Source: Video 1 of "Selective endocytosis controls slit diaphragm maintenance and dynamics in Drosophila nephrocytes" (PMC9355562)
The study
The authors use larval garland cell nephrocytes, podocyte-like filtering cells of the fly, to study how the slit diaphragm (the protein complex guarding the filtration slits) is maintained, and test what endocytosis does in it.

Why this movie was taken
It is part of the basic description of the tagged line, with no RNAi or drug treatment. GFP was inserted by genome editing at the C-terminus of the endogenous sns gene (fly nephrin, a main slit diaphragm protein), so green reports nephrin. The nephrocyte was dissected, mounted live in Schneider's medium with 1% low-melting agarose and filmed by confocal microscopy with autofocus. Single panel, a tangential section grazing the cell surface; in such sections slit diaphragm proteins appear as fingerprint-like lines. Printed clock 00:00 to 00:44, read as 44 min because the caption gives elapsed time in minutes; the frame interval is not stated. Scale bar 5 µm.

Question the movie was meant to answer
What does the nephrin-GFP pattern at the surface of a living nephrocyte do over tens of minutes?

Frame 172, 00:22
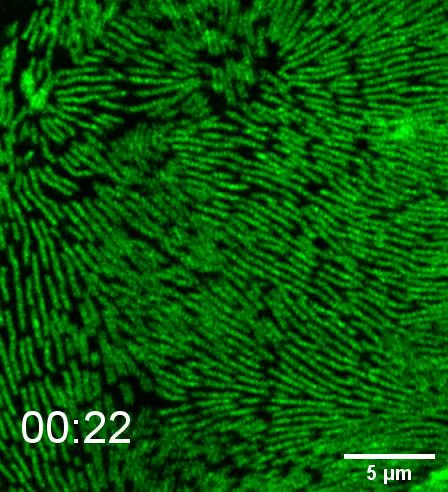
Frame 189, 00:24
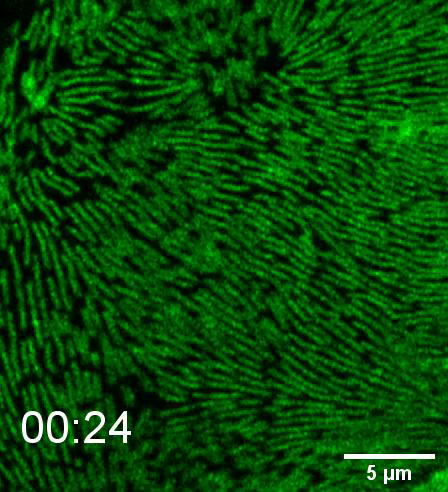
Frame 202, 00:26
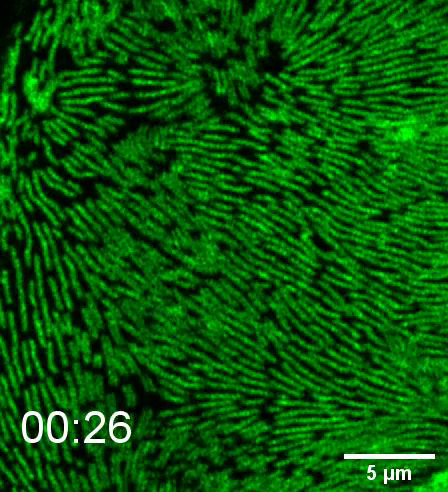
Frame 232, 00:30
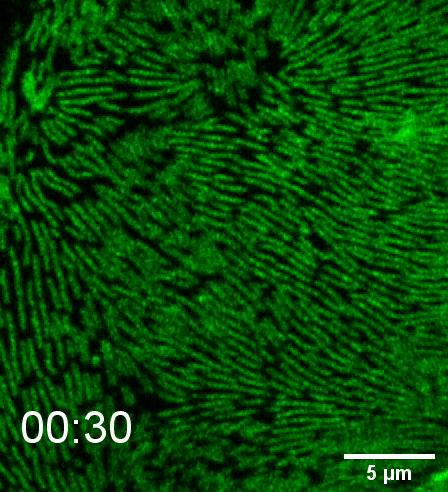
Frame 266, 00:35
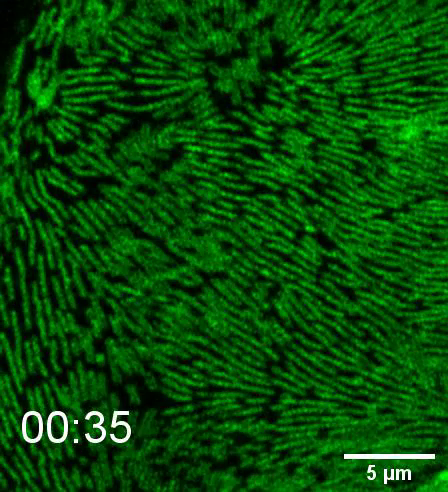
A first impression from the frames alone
A nephrin-poor crescent opens at an orientation border while its surroundings stay rigid. Frames: small dark breaks merge after about 21 min into one gap, which becomes a crescent around the end of the crosswise slits and stays open through sharp and dim frames. The notes put it at about 0.5 to 1.1 µm², while landmarks away from the edge move no more than about 0.05 µm relative to one another. Inference: a tear or stretch should push neighbouring slits apart. A gap that grows among fixed neighbours fits slits being dismantled or shortened from their ends, or membrane sinking out of plane. Orientation borders may be where an otherwise anchored filter is edited.

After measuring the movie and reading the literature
Holes slowly widen in a "stable" kidney-like filter
In one living, untreated fly filtering cell kept outside the body, gaps in the nephrin stripe pattern widened over 44 minutes, one of them into a crescent, and this happened across the view rather than specially where stripes of different direction meet.

What cannot be tested comes first: this is one cell in one optical plane, with no membrane marker, no unscanned control and no second untreated surface movie. The cause is therefore open.

The crescent itself is real. Three small dark spots at the edge of the fine crosswise domain, present from frame 1, widen and join. Their area grows from 0.56 to 1.28 µm², about ten times the image-to-image scatter, beginning near 11-14 min rather than 21. Dim images do not change it.

The newly dark strip was formerly crossed by slits and short links. Near 30 min about half a micrometre of one long slit disappears at its end while a parallel slit keeps its end. The remainder then brightens as part of its neighbour vanishes, one event that looks like merging, although the slit's total signal does not rise. Most of the lost signal does not reappear within about a micrometre, but with some normalisations up to a third may. The surroundings are not fully rigid: the bordering slits and patch move 0.1-0.2 µm, against 0.04 µm or less elsewhere. Removal from the plane is the best reading; stretch probably contributes, and sinking of the membrane is not excluded.

The wider idea, that orientation borders are where the filter is edited, fails its test. Over the field 45 patches opened and 6 closed, with the same imbalance at other thresholds, at similar brightness (31 to 2) and in all four quadrants. Their excess at disordered sites rests on the crescent and the fan hole; without these it vanishes, and the few closings sit at such sites too. New dark patches do adjoin existing ones more than chance, 95% against 77%.

Caution is needed about the driver. The cell is dissected, embedded and repeatedly scanned. Another control cell, in cross-section, rounds up and later shrinks 11% and wrinkles, but that shrinkage starts near 45 min, later than the gaps here.

The paper calls this movie stable; Fig. 1C-C'' shows the same cell with a larger hole at 0:45, without comment. It reports growing gaps, and fusion before gaps, only after Rab5 silencing. In overall layout 'stable' is fair: start and end correlate at 0.82. For single slits it is not. My measurements do not show that the Rab5 effect is wrong: its movie could not be compared reliably, and once settled it showed no net opening, 34 against 29. What remains is modest: control surfaces need a measured rate of gap growth too.

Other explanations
1. Change of local surface height (membrane sinking, or the plane grazing differently), about 25%. For: single plane, no membrane marker; the cell edge enters at top left late; Video 2 changes shape. Against: crescent area ignores brightness dips (r=0.14); single slit pieces vanish beside intact sharp ones; opening occurs in all four quadrants, though a slow change of plane could do that too. Not excluded.
2. Stretch or tearing, about 20%. For: positive local divergence and 0.1-0.2 µm outward motion of the east and south borders; up to a third of the lost signal may lie nearby. Against: the new dark strip replaces formerly bright slit links. Probably contributes.
3. Bleaching, threshold or display, about 5%. Mean brightness falls 20%, but dim images lower the field gap measure (r=+0.92), and opening still exceeds closing 31 to 2 in images of similar brightness.
Laser damage or ex vivo deterioration is a possible driver within any of 1, 2 and the best explanation, not a separate rival; untested.

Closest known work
Nearest, opened: PMC9355562 (the source). Same: growing gaps and slit fusion on a live nephrocyte surface, and rapid nephrin turnover. Differs: it assigns gap growth to Rab5 loss and calls this control stable. Left as new: only that net gap opening is measurable in its own control, in one cell.
PMC8710305 (opened, passages): CUBAM endocytosis and slit positioning, gaps in mutants; no live gap opening in the passages read.
PMC10851022 (opened, passages): blocked endocytosis and oxidative stress cause slit defects; no live wild-type surface in the passages read.
PMC8898902 (opened, passages): review, slit diaphragm 'highly dynamic'; no control time course in the passages read.
PMC9265458 and PMC12489029: abstracts only (slit spacing under mTOR inhibition; static cryo-ET).
None of the papers retrieved in 7 searches describes it by title and opening; absence from this search is not proof.

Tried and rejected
Orientation-border enrichment: gone without the two largest sites; closings share the bias. Focus or dimming as the cause of the crescent: not supported. Full non-recovery of signal nearby, claimed in my first draft: narrowed, since it depends on the normaliser. The 95% adjacency figure: now given with its chance level of 77%. Control against Rab5-RNAi rate: abandoned, because Video 4 registration is unreliable early, settled openings equal closings, and a check used a wrong bar length. Video 2 ring beading (CV 0.075 to 0.142): not used, as the profile is near saturation and the outline wrinkles. Single-slit totals fall to 0.81-0.92: the y=158 slit brightens in peak but does not gain in total, so merging with conserved protein is not shown.

